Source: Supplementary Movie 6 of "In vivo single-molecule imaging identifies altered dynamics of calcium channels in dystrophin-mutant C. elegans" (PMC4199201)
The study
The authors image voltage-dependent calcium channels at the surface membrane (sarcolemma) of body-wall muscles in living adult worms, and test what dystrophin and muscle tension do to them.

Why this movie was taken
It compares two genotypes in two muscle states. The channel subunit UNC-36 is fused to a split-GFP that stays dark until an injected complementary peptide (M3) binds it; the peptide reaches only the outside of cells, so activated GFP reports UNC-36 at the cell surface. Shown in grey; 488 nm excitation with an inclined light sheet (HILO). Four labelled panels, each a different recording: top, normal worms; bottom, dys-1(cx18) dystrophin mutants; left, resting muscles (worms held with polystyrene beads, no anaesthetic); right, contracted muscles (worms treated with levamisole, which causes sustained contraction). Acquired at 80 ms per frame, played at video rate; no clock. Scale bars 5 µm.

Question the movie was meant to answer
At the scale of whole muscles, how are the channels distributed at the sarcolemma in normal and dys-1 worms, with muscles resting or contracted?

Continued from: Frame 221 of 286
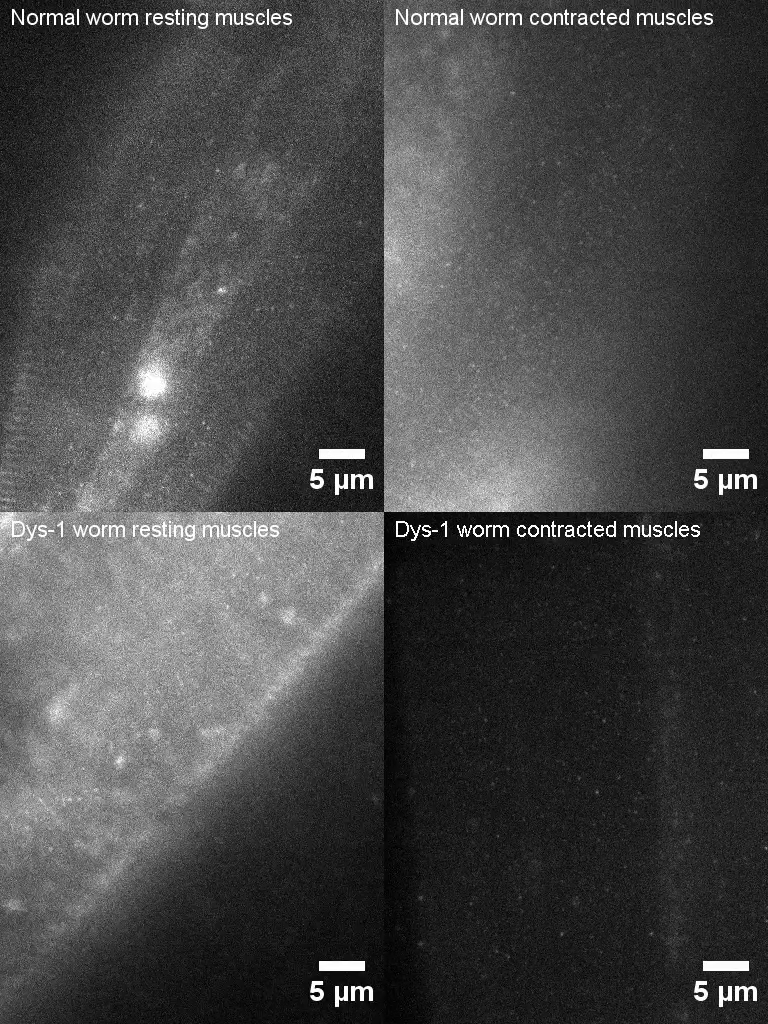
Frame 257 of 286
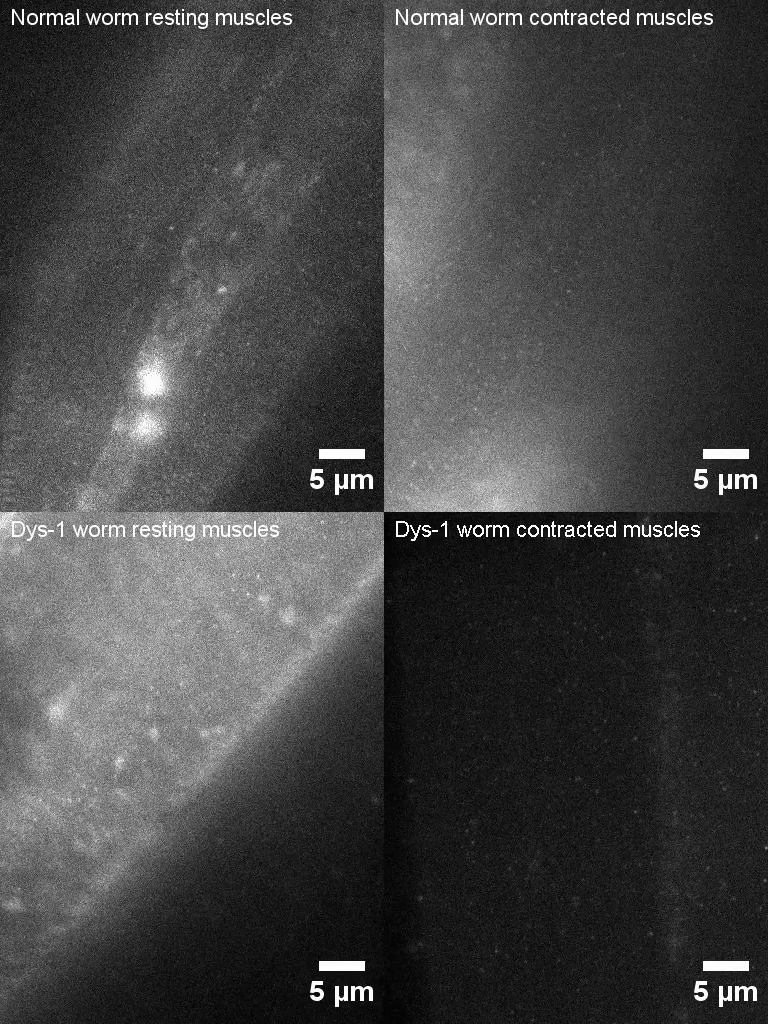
The resting normal worm now holds still over about 2.9 s: the two-lobed structure and a compact bright spot at the margin of the internal tissue keep their positions. The cuticle ridges nevertheless soften on both flanks while rounded outlines in the internal tissue become clearer. With no sideways movement, this probably reflects a small shift in depth, placing the light sheet slightly deeper, so the sparser UNC-36 puncta by the end need not mean channel loss.

The isolated UNC-36 spot on the convex side of the earlier bend returns about 0.3 s after it vanished, within 0.1–0.2 µm of the same place. It shines at its former brightness for about a second, then goes out in a single step and stays dark. Its earlier disappearance was therefore a blink, not channel removal or bleaching, and the channel had kept its site while dark. The final loss is probably bleaching, although the depth shift or a longer dark period could also hide it.

Contracted normal muscle keeps a weakening puncta field. In resting dys-1 muscle, a few fine puncta stand out beside fixed larger bodies late on; blinking or focus is likelier than insertion. In contracted dys-1 muscle, several spots dim or disappear while others remain in place, again showing no visible sweep or clustering.

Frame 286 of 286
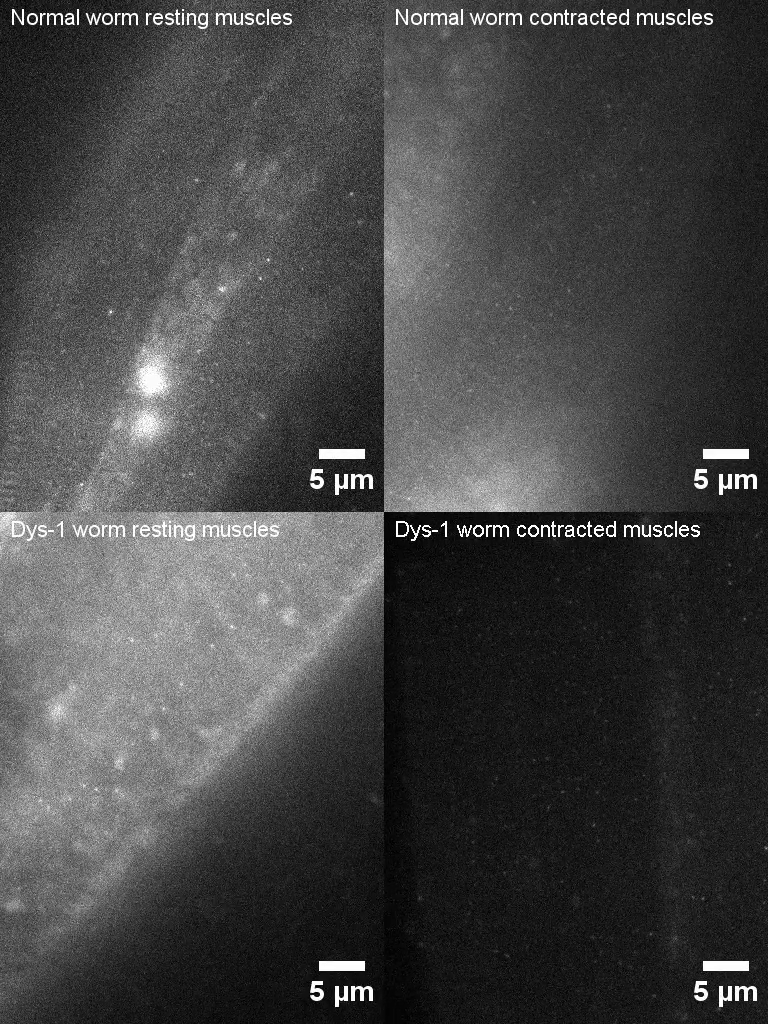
The resting normal worm stays still over the last 2.3 s, yet its UNC-36 channels come back into view. Fine puncta sharpen on both sides of the internal tissue, mostly in the last second, while its rounded outlines soften. Membrane probably returned to the light sheet, supporting my reading that the earlier sparseness was a depth effect; simultaneous insertion at scattered sites is unlikely. One punctum beside the compact bright spot holds its site for about 0.8 s, while a neighbour fades and another appears nearby, consistent with a confined channel among blinking ones.

In resting dys-1 muscle, fine puncta change between fixed larger bodies, some in short rows. Contracted normal and dys-1 muscles keep faint, scattered spots. At whole-muscle scale, UNC-36 therefore stays punctate and distributed without dystrophin, with or without sustained contraction. In contracted dys-1 muscle, about one in six of the first second's spots can still be found at the same site after 22 s, well above chance, so at least these channels are held without dystrophin. Most of the others are lost to bleaching before they could reveal movement, so a mobile fraction remains possible and needs single-molecule tracking.

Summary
In body-wall muscle, depolarization opens calcium channels in the sarcolemma, and calcium entry drives contraction. Dystrophin, linked to the cytoskeleton, could anchor channels or shield them from tension. Over about 23 s, surface UNC-36 appeared as discrete puncta in all four muscles, never as a continuous sheet.

The unanaesthetised normal worm bent at about 3–5 s, held the bend until about 8.7 s, then straightened until about 15 s and came almost to rest by 18 s. Cuticle ridges inside the bend crowded from 1.3 to 0.9 µm, so that side shortened by nearly a third and its muscles were only relatively resting. Its puncta came and went as membrane crossed the light sheet. The levamisole-treated normal muscle also crept about 1 µm lengthwise, mostly between 3 and 7 s, carrying its whole spot field without changing the pattern. Both dys-1 muscles kept fixed landmarks.

Spots thinned from the start in contracted normal and both dys-1 muscles, without spreading or clustering. GFP bleaching, with blinking, explains most of this, so falling spot counts do not show channel loss. Early views are the best guide to distribution.

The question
The movie answers this partly. UNC-36 is punctate and spread across muscle surface in both genotypes and both states. Frame 1 shows it best: a dense oblique field in contracted normal muscle, a band near the body edge in resting dys-1 muscle, and a wide field in contracted dys-1 muscle. Resting normal puncta lie in loose lines, clearer in frames 15–44. After 4.5 s, once body drift is allowed for, about half the starting spots are still within 0.25 µm of their sites in contracted normal (58%), resting dys-1 (48%) and contracted dys-1 (52%) muscle, against 3–8% by chance. In the moving resting normal worm about half hold their sites over 1 s early on, and one spot blinked on and off at one site in its membrane for 8 s (frames 138–236). Losing dystrophin therefore does not abolish surface UNC-36, gather it into large clusters or free most of it. Density, spacing and survival cannot be compared closely across different worms, depths and bleaching. Subtler redistribution and a mobile fraction remain open.

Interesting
First, UNC-36 spots form rows running nearly lengthwise, about 1 µm apart along the row in contracted dys-1 muscle and 1.2–1.6 µm in contracted normal muscle; resting dys-1 muscle shows weaker rows along its edge. Dense bodies stand in rows with gaps of 1.0–1.5 µm (PMC12703992), and L-type channels lie near them (PMC2928805). The channels probably follow that lattice, which would then not need dystrophin. I am confident of the rows and moderately sure of the cause. Label dense bodies alongside UNC-36, before and after levamisole.

Second, as the resting normal worm bent, the two-lobed structure slid about 6 µm along the body while muscle puncta beside it moved about 1.4 µm (frames 33–66); it slid back during straightening. Deeper tissue, perhaps gut, slips past muscle during bending. I am fairly sure of the slip and unsure of the tissue; two-marker imaging of gut and muscle would test it.

Third, diffuse haze fell by about three quarters in contracted dys-1 muscle but, allowing for the apparent frame-by-frame rescaling of the other panels, by just under half in contracted normal and resting dys-1 muscle. The former may include bleachable activated GFP, the latter more gut autofluorescence. I am unsure, since illumination may differ. In the study's Movie 4, a worm without M3 peptide shows almost no fine puncta at muscle depth but still has larger blurred bodies and haze; timing haze decay in such worms would separate the sources.

